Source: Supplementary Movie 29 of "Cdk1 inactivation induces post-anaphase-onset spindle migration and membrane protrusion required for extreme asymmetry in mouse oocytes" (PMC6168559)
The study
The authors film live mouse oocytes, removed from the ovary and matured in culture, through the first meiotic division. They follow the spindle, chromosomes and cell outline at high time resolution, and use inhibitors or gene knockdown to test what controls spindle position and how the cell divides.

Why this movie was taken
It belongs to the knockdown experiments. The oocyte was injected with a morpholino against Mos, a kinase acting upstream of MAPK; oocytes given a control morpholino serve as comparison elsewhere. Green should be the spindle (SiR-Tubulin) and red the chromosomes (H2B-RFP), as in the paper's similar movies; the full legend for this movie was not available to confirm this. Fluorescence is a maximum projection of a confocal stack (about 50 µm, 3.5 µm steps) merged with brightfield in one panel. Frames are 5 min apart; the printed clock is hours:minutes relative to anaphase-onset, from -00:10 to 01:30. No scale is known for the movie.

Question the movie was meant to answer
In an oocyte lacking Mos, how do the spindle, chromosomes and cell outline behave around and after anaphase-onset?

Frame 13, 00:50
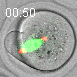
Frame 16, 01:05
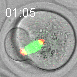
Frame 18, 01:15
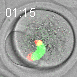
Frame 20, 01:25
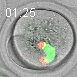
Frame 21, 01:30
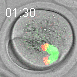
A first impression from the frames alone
The intact central spindle bends into a horseshoe while its inner chromosome set acts as a pivot. Seen: the spindle is straight at 01:05, bent at 01:10 and a tight arc by 01:30. From 01:05 to 01:20 the inner set barely moves while the outer set travels along the egg boundary. The chromosome sets come closer, but the microtubule arc does not clearly shorten. Established: a late-anaphase spindle normally shortens into a midbody pinched by the ring. Inference: a cross-linked bundle, held in egg cytoplasm at one end and carried by the cap or cortex at the other, is buckled by load rather than disassembled. An incomplete or off-centre furrow could allow this. The background does not mention such bending.

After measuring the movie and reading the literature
Late division spindle folds into a horseshoe
In one mouse egg lacking Mos, the late division spindle folds into a horseshoe instead of thinning to a thread; a clear bend is also seen in one of four untreated eggs and in one drug-treated egg from the same paper, so loss of Mos is not required, and its cause in this egg is undecided.

Two tests come first. The z-stack that would separate true folding from a roll in depth is not available. And the test of my first explanation, a one-sided furrow pushing the midzone sideways, came out against it in this oocyte.

At the end of the first meiotic division the central spindle normally thins to a thread in the neck of the polar body. In this one Mos-depleted oocyte it does not. It is straight at 01:05, bent at 01:10 and a horseshoe by 01:20-01:30. Bend height over chord rises from 0.04 to 0.59. From 01:05 to 01:20 the outer chromosome set moves 15.8 px and the midzone 14.2, the inner set only 3.2, so the spindle hinges about its inner end; later the inner end moves too. The chord shrinks by a third while fitted arc and fluorescent area stay level; real shortening came earlier. The observation stands, in projection.

Bending is not peculiar to Mos loss. It is clear in 1 of 4 untreated oocytes (Movie 31, 0.39) and 1 of 1 Y-27632 oocyte (Movie 28, 0.28), mild in untreated Movie 32 (0.12-0.18), and by eye absent in Movies 3 and 30. With one Mos movie, frequency cannot be compared.

The cause may differ between oocytes. In Movie 31 the midzone leads both chromosome sets, as a pushing furrow predicts. Here it travels with the outer set. This favours the first reader's view that the outer half is carried by the cap as it slides or rolls over the egg, about 55%. The cap outline overlaps the egg and egg texture decorrelates at onset (0.16 against 0.36), so part of the apparent bend may be a roll. A furrow push remains possible, 25%: the first bulge does point away from the deeper notch. Load, buckling and attachment are inferred, not seen.

The source paper prints the curved spindle in this oocyte (Fig. 7b) and the untreated one (Fig. 8d), but the passages found do not discuss it; Supplementary Fig. 12 shows Mos polar bodies without spindles. The nearest paper opened, PMC7341875, reports one-sided furrows in over a third of Mos-depleted oocytes. U-shaped spindles are published in worms (PMC10775986), and a pole dragged by the cap in mouse MII (PMC3179692). What is left as new is a measured hinge in a single oocyte. Three-dimensional imaging of Mos and control oocytes, with the cap tracked, would decide.

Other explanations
1. One-sided furrow pushes the midzone (about 25% as main cause here). For: the deeper notch is upper left and the first bulge points away from it (46 and 29 deg below image-right, a check, against about 40 deg by eye); well supported in 1 of 1 one-sided-furrow movie, untreated Movie 31. Against: midzone does not lead here; abrupt onset; furrow tip not traceable; by frames 20-21 bulge and notch directions differ by about 30 deg; the two-sided Movie 32 also bends mildly.
2. Whole-oocyte roll reveals a bend already lying along the viewing axis (about 15%). For: texture drop at 16-17, chord already shortened while looking straight. Against: the two chromosome sets move very unequally. Cannot be excluded in 2D, and overlaps with the best reading.
3. Mos loss makes the bundle long or weak, as sufficient cause (below 5%). Mos spindles are longer (Fig. 7f), but 1 of 4 untreated and 1 of 1 Y-27632 oocytes bend clearly. Mos may favour bending indirectly; not tested.
4. Segmentation, spliced frames or display artefact (below 2%): two masks agree, no repeated frames, obvious by eye.

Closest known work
Nearest: PMC7341875 (opened, text only; Nampt, 2020). Mos depletion gave unilateral furrowing deep in the oocyte in over one-third of cases versus none in mock-depleted. Same: Mos oocytes and furrow geometry. Differs: bending not mentioned in the passages retrieved; figures could not be viewed.
PMC10775986 (opened; C. elegans, 2023): meiotic anaphase spindles bend into a U, partly myosin-dependent, when crosslinkers are doubly lost. Differs: worm, weakened bundle, before membrane ingression.
PMC3179692 (opened; 2011): one-sided furrow plus cap protrusion rotates the mouse MII spindle, one pole dragged by the cap. Same: cap dragging a pole. Differs: MII, rotation not folding.
PMC4557309 (search result only): central spindle under tension must be flexible yet intact.
PMC6168559 (source): pictures but does not discuss the bend.
Left as new: only the measured hinge-like folding of a mouse MI central spindle in one oocyte.

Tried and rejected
One-sided furrow pushing the midzone was my first preference; lowered after the midzone test. Mos-specific bending: rejected as a sufficient cause, because 1 of 4 untreated oocytes bends clearly. Shortening during bending: not supported in 2D. In-plane rotation of the whole egg: about 0-9 deg per step, frames 16-17 unreadable. Repeated frames: none. Movie 3 after frame 9 and Movie 30: tracking lost a chromosome set or jumped, so straightness there rests on the eye. Last values of Movies 31 and 32 discarded, bundle broken.

